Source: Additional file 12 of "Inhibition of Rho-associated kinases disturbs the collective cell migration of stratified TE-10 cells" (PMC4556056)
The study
The authors grow TE-10 cells, a line from a human esophageal squamous cell carcinoma, at high density on glass so that they pile up into a multilayered sheet. They scrape away about half of the sheet with a glass slide, film the remaining part, and test what Rho-associated kinases (ROCKs) and RhoA do, using inhibitors and siRNAs.

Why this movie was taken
It is the phase-contrast movie of cells treated with the ROCK inhibitor Y27632 (20 µM in the methods, 5 µM in a figure legend; the dose for this movie is not stated). Untreated controls are in other files. Single grey panel, no fluorescent marker shown; the cell sheet is at the bottom and the cell-free glass above. The methods say time-lapse images were taken every 15 or 30 min for 48 h, starting 24 h after wounding; which interval applies here is not stated. No clock or scale bar is visible in the supplied first and last frames.

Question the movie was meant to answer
How do the cells at the wound edge and the sheet behind it behave over time when ROCK is inhibited?

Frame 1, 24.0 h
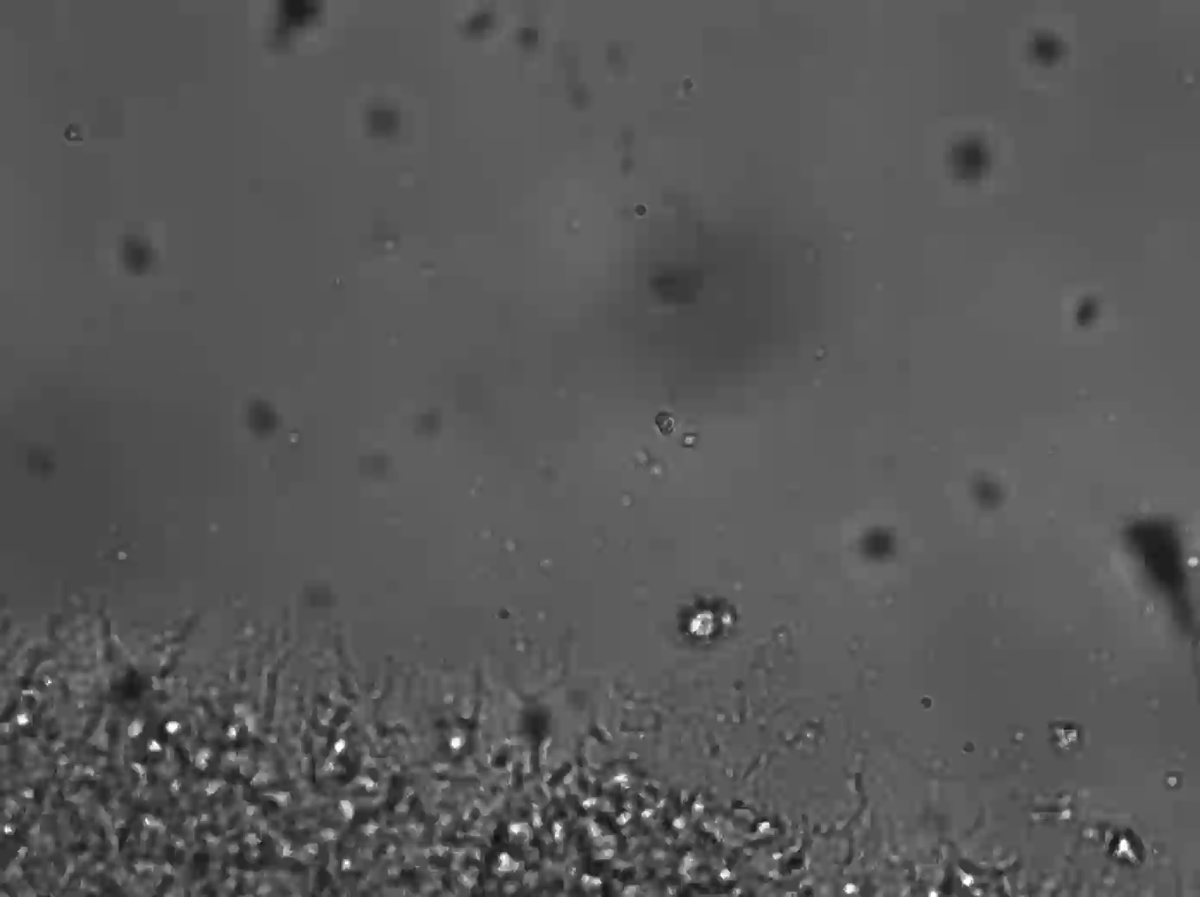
The TE-10 carcinoma cells form a stratified sheet whose front, about a day after wounding, borders bare glass. Cells at such a free edge normally push out actin-rich lamellipodia, grip the glass through integrins and pull, while cadherin junctions pass that tension back to the followers. RhoA-activated ROCK supplies much of the pull: it raises myosin II light-chain phosphorylation, both directly and by inhibiting myosin phosphatase, and it stabilises actin through LIM kinase. In other cells this contractility retracts protrusions and trailing ends and helps keep a margin taut. Y27632 removes much of it, so the movie asks whether a piled-up sheet can still advance as a unit, and what its edge and interior do with less tension.

The sheet is still thick and coherent, its crowded interior strongly refractile with scattered bright cells that are probably rounded or lying on top. Its margin is ragged: a thin, low-contrast fringe sends narrow, sometimes bent or forked processes onto the glass, with no smooth, taut border. That fits weak retraction under ROCK inhibition, but when the drug was added is not stated and untreated edges can also be irregular, so one frame cannot assign the cause or show movement.

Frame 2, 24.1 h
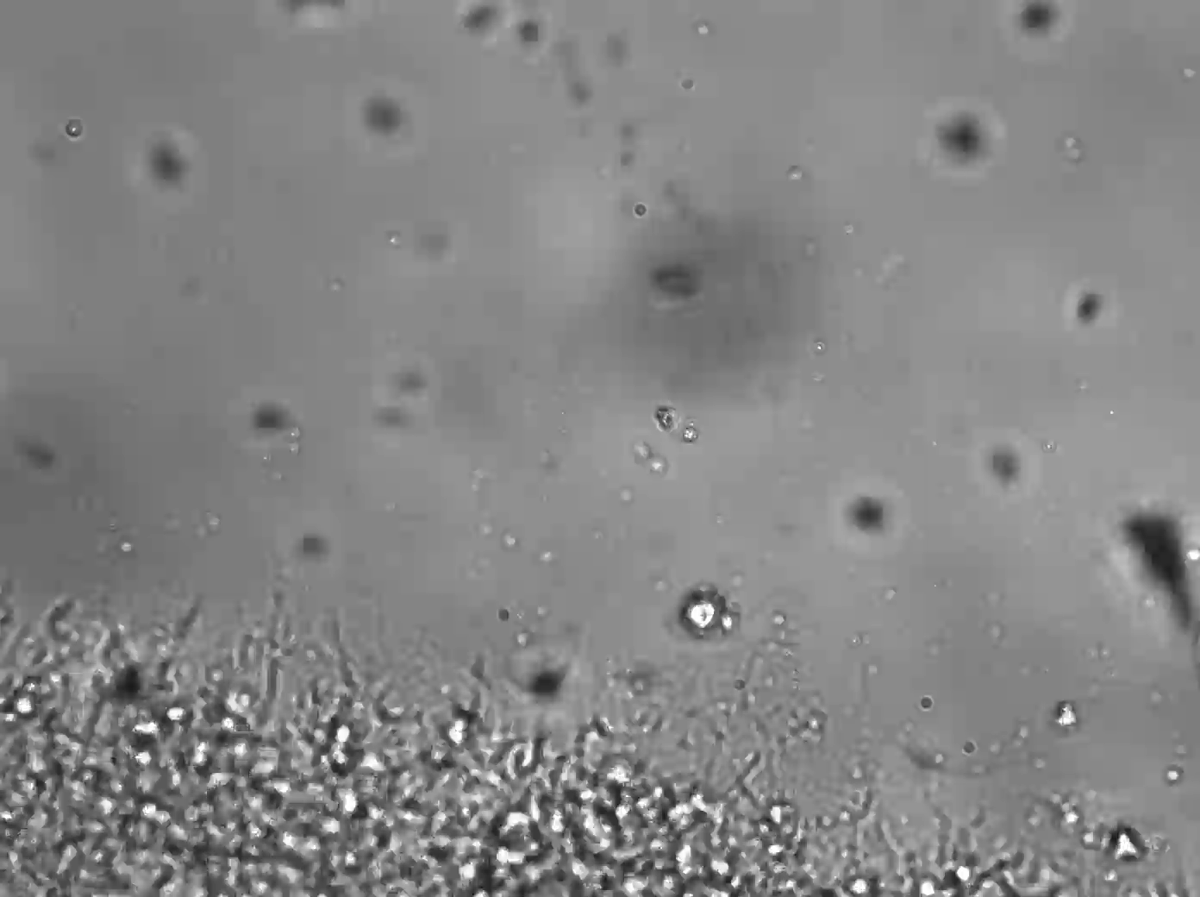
The stratified sheet stays intact over this short step, with no resolvable advance beyond field drift. Its crowded interior keeps recognisable bright cells in nearly the same arrangement, so cell-cell adhesion is still holding the layers together. Sharper contrast in this frame probably reflects focus and illumination rather than a change in the cells.

At the margin, several narrow processes persist, and one or two toward the left reach straight out onto the glass, more clearly outlined than before. Cells could be keeping these extended because, with ROCK blocked, myosin II pulls weakly on them while Rac- and Arp2/3-driven actin assembly continues, as reported in other cells. That remains a guess: sharper focus could make existing processes look longer, and they may include retraction tails rather than leading protrusions. Longer tracking is needed to tell whether they pull the sheet forward.

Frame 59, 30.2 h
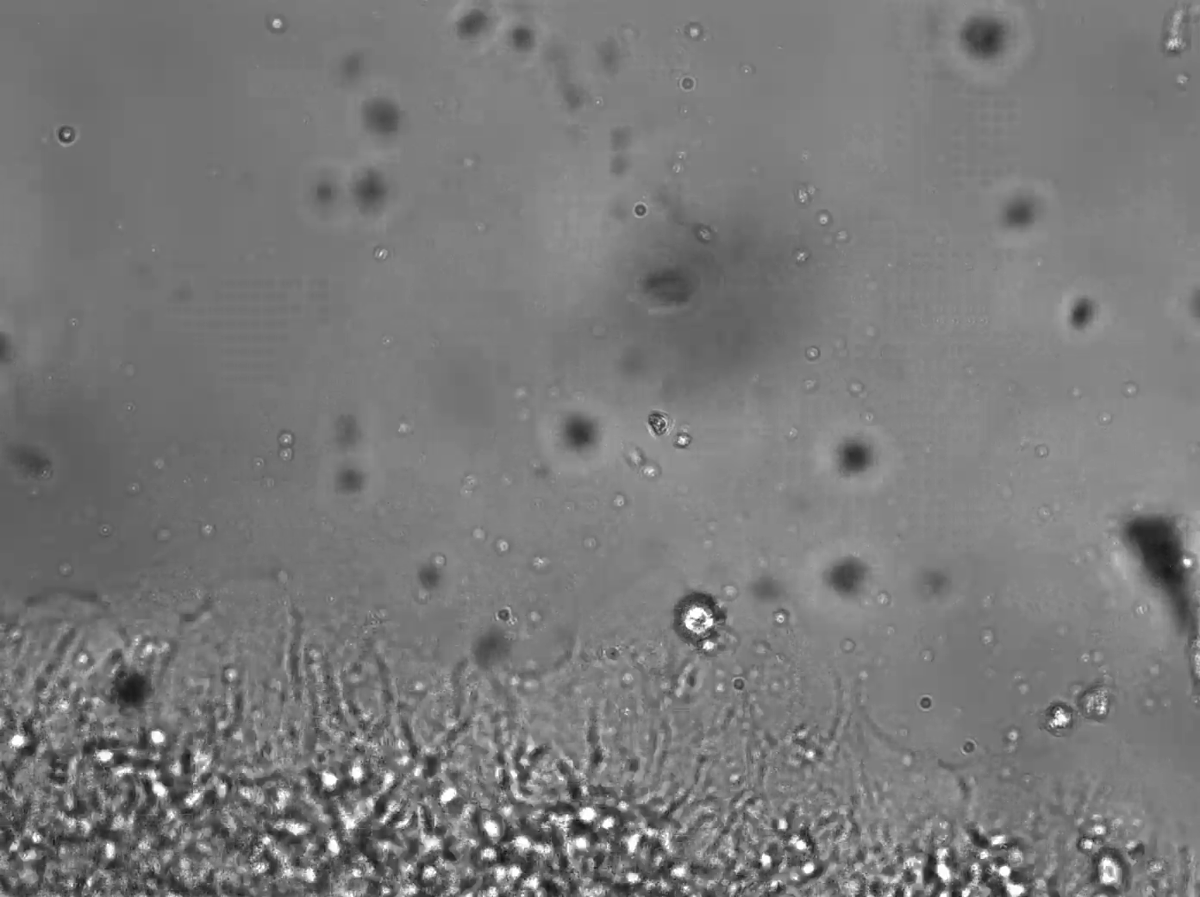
The TE-10 sheet is thinning at its front: marginal cells are flattening over the glass and widening the thin zone, while the piled-up region behind loses ground. Relative to debris fixed on the glass, the thin margin advances only modestly, whereas the boundary of the refractile, crowded mass recedes gradually, most clearly in the middle. With ROCK blocked, lower cortical tension probably lets cells spread under Rac-driven actin assembly, and some upper-layer cells may settle onto the glass. A focus shift could exaggerate the thinning, but it persists across hours.

Faint, curved lamella edges now outline parts of the front, so I would revise the earlier reading: many narrow "processes" lie within a thin cell layer, as borders, ridges or elongated tails, rather than projecting alone onto bare glass. The layer remains continuous, with no clear breakaway of cells, suggesting junctions still hold. Near 29 h one rounded cell in the thin zone contains parallel bands. The paired H2B-GFP movie of the same field shows a chromatin plate there at 29.1 h and two faint plates at 29.6 h, and the cell is flat by 30.2 h, so it is probably dividing.

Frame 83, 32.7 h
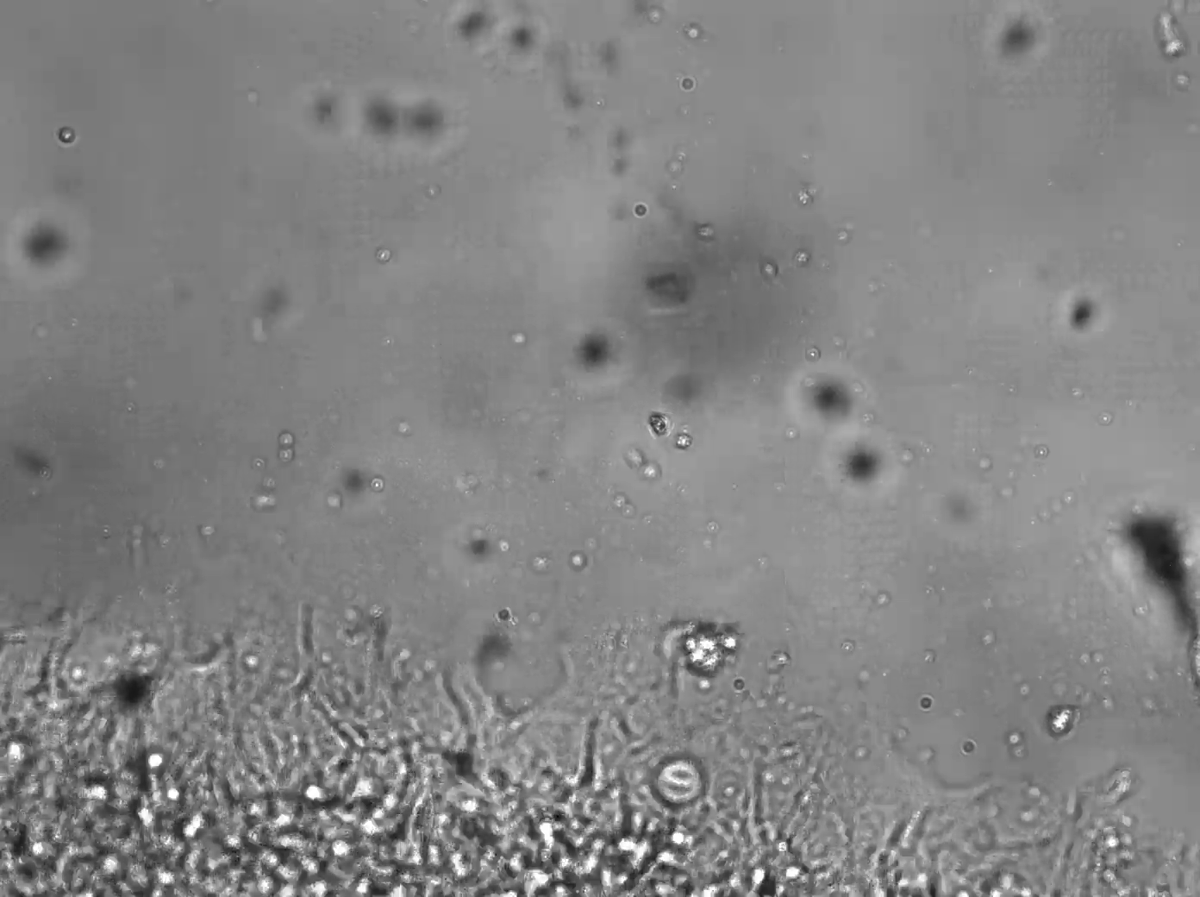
The thin margin keeps its ground without gaining more, while the crowded, refractile region behind it keeps shrinking, most clearly toward the right. Relative to fixed debris, the front makes no clear net advance, and next to the dark debris near its middle a shallow concavity deepens into a smooth-edged bay. Cells there have withdrawn locally while their neighbours stayed spread, so retraction is not abolished; residual myosin activity or elastic recoil could drive it. Spreading of piled-up cells therefore still does not translate into forward movement of the sheet.

In the thin zone, one cell goes from an irregular outline to a sphere over about an hour, then shows parallel bands by 32.7 h. The paired H2B-GFP movie shows a single chromosome plate in it from about 31.1 h, so it is in metaphase and has not yet divided. Mitotic rounding elsewhere needs RhoA, Rho kinase and myosin II [PMC3763371], together with osmotic pressure, so enough of these apparently remains. The bright round cell at the margin becomes lobed and clustered. Its chromatin was already one compact bright spot at 24 h and starts to break up near 31.6 h, so this is probably a dying cell fragmenting rather than a new response.

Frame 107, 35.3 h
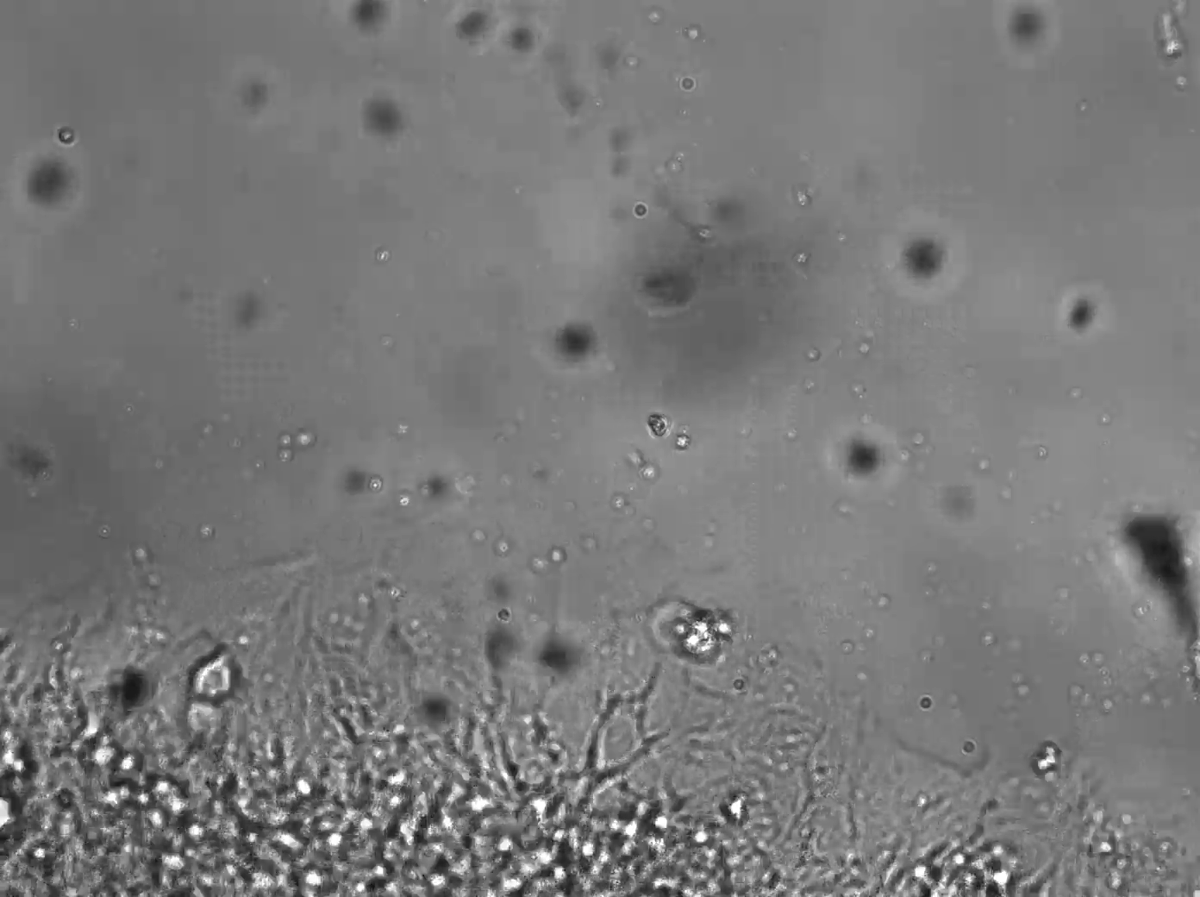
The front of the TE-10 sheet is advancing again, mainly by spreading thin lamellae. To the left, faint curved edges appear beyond the former fringe from about 33 h and textured cell layer fills in behind them. The smooth bay near the middle fades after 33.6 h and is occupied by 35.3 h, so that local withdrawal was temporary. Rac-driven actin assembly probably continues with weak opposing contractility, leaving neighbours joined as they spread. Branched ridges behind the bay may be elongated cells or stretched borders.

The refractile mass no longer recedes in the middle, so its earlier shrinkage may have been partly a focus effect.

The banded round cell persists to 33.6 h, then flattens from view within about an hour, consistent with mitotic exit, though no daughters are resolvable. Another cell goes through a whole division: it rounds up by 33.1 h, shows a central bar at 34.2 h, stretches into a two-ended body at 34.7 h and is two touching bodies at 35.3 h. The paired H2B-GFP movie shows condensing chromatin, a plate, then two separated plates at the same times, so anaphase and furrowing proceed within about half an hour of each other despite Y27632.

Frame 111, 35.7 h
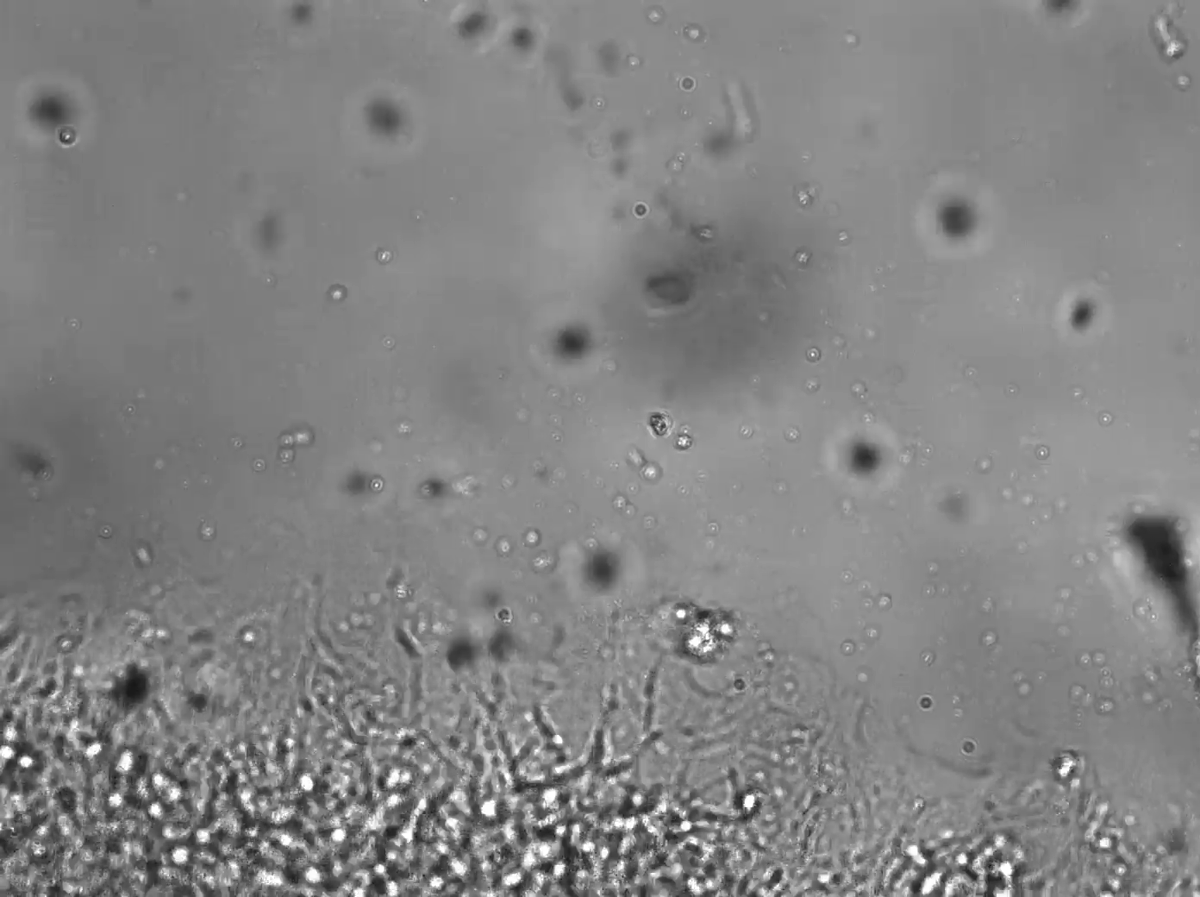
The TE-10 cells keep remodelling the thin margin without carrying the sheet forward. The faint lamella edge that had pushed furthest out on the left is no longer visible, and the textured layer now ends slightly closer to the crowd. These cells may have withdrawn a weakly anchored lamella, as residual myosin activity or membrane tension would allow, but a focus change could also hide so thin an edge. The advance I described at 35.3 h was therefore, at least on the left, not clearly consolidated.

Behind the former bay, the branched ridges lose their closed loop and become separate strands. The cells there are probably changing shape or shifting their contacts, while the layer remains continuous. The crowded mass holds roughly the same boundary.

The two daughters on the left have already flattened, leaving a pale patch and a small dark spot; in the paired H2B-GFP movie two dimmer, rounded nuclei lie there, as expected after mitotic exit. The clustered cell at the margin loses much of its pale lobe, compatible with continuing death.

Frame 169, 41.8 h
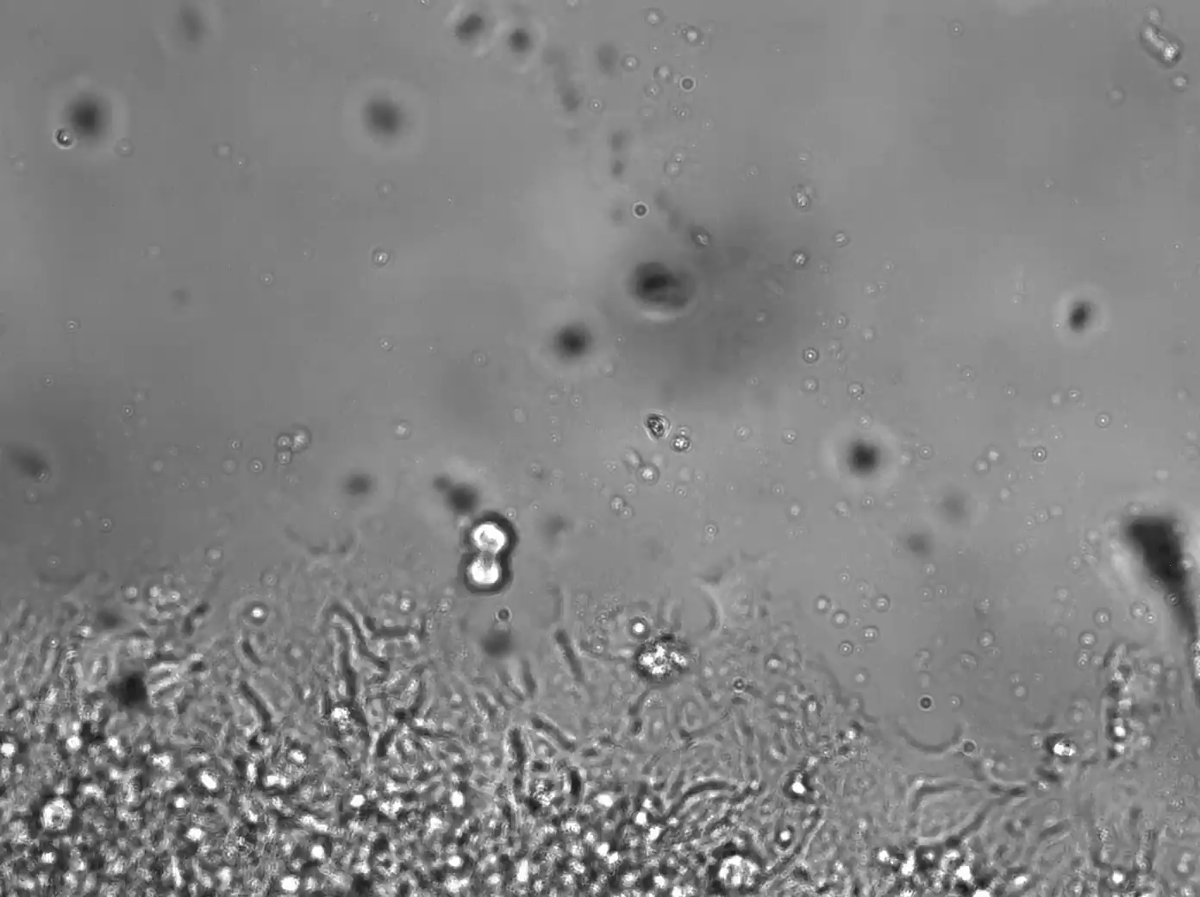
Marginal TE-10 cells are rounding up, dividing and respreading while the layer stays joined. Toward the right, a cell rounds by 38.2 h, is a bright pair at 38.8 h and gives way to flat, branched cells by 39.8 h. Beside the clustered body, a pointed cell stands at the front at 39.8 h, is an oval with a central bar at 40.4 h and a waisted pair at 40.8 h, and is flat again by 41.8 h. Farther left, another pointed marginal cell at 41.3 h becomes a pair in the same place by 41.8 h. The paired H2B-GFP movie shows separated chromosome plates in all three pairs, and others split deeper in the layer. Cytokinesis therefore starts normally in these cells. RhoA drives furrowing partly through ROCK, so residual ROCK or other RhoA effectors may support it here.

Faint curved edges reach slightly farther out on the left, but net advance remains modest. Scalloped edges between anchored points on the right suggest remaining tension. The crowded mass again loses refractility, consistent with thinning, though focus may contribute. The clustered body shifts back toward the sheet, suggesting it is loosely attached.

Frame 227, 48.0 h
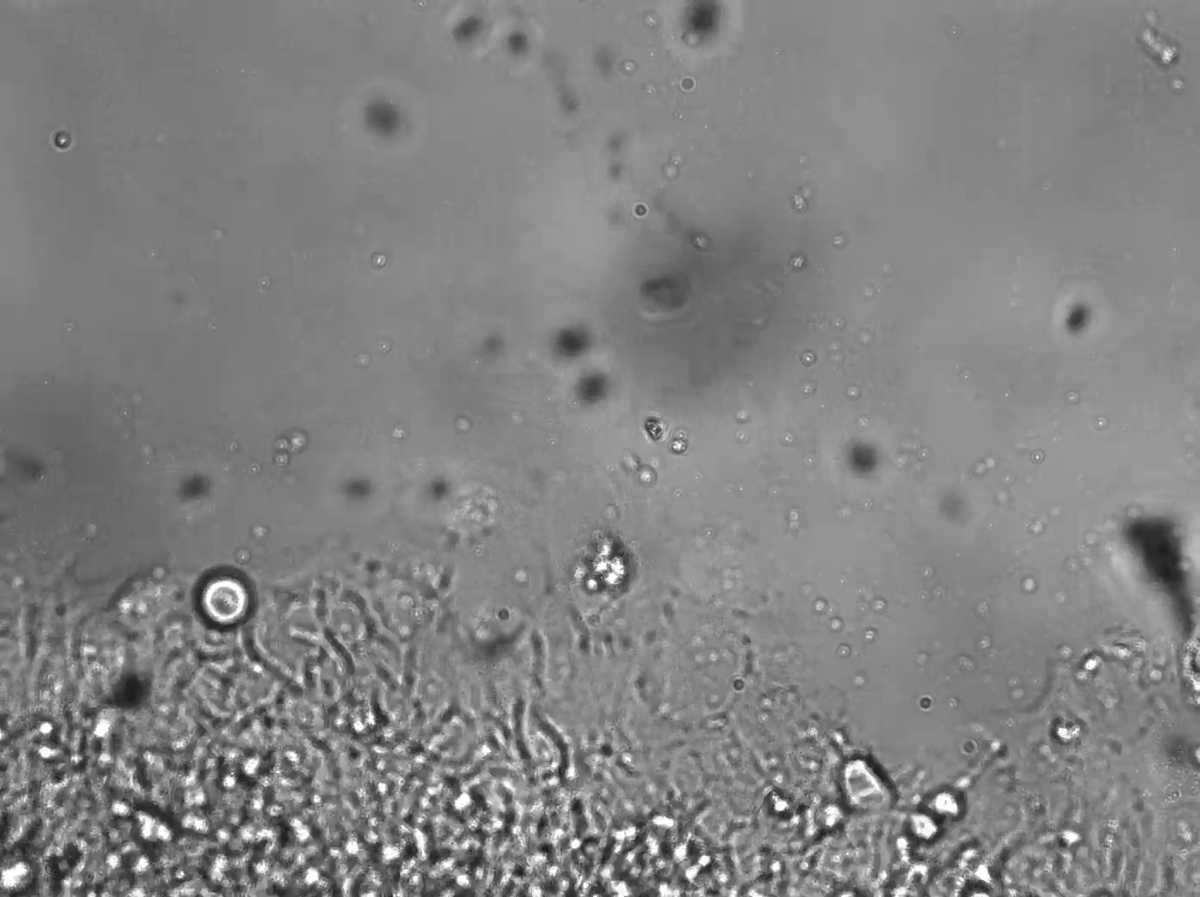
The TE-10 cells at the thin margin go through a cluster of divisions, then flatten back into the layer. The pair at the front is replaced by two flat, granular patches within about an hour. Farther left, one cell contracts from an irregular shape by 43.9 h, is spherical by 44.4 h, paired by 46.9 h and flat by 48.0 h; a tailed neighbour follows similarly, with a chromosome plate at 44.9 h in the paired H2B-GFP movie and separated sets by 46.9 h. Similar pairs form toward the right. Rounding, separation and respreading can therefore proceed under Y27632, probably through osmotic pressure, residual ROCK or other RhoA effectors.

One cell between these two behaves differently. It rounds between 45.5 and 46.4 h, forms an unusually bright chromosome plate by 45.5 h and still holds it, unseparated, at 48.0 h. Its large nucleus beforehand suggests extra DNA, and a spindle that fails to satisfy the checkpoint would explain the delay; whether the drug contributes cannot be told here.

The middle of the front creeps farther over the glass, carrying the clustered body outward, and the right flank spreads too. The bay between them persists; its smooth concave border at 46.0 h suggests remaining tension. The refractile crowd continues to thin, so spreading still outpaces advance of the thick sheet.

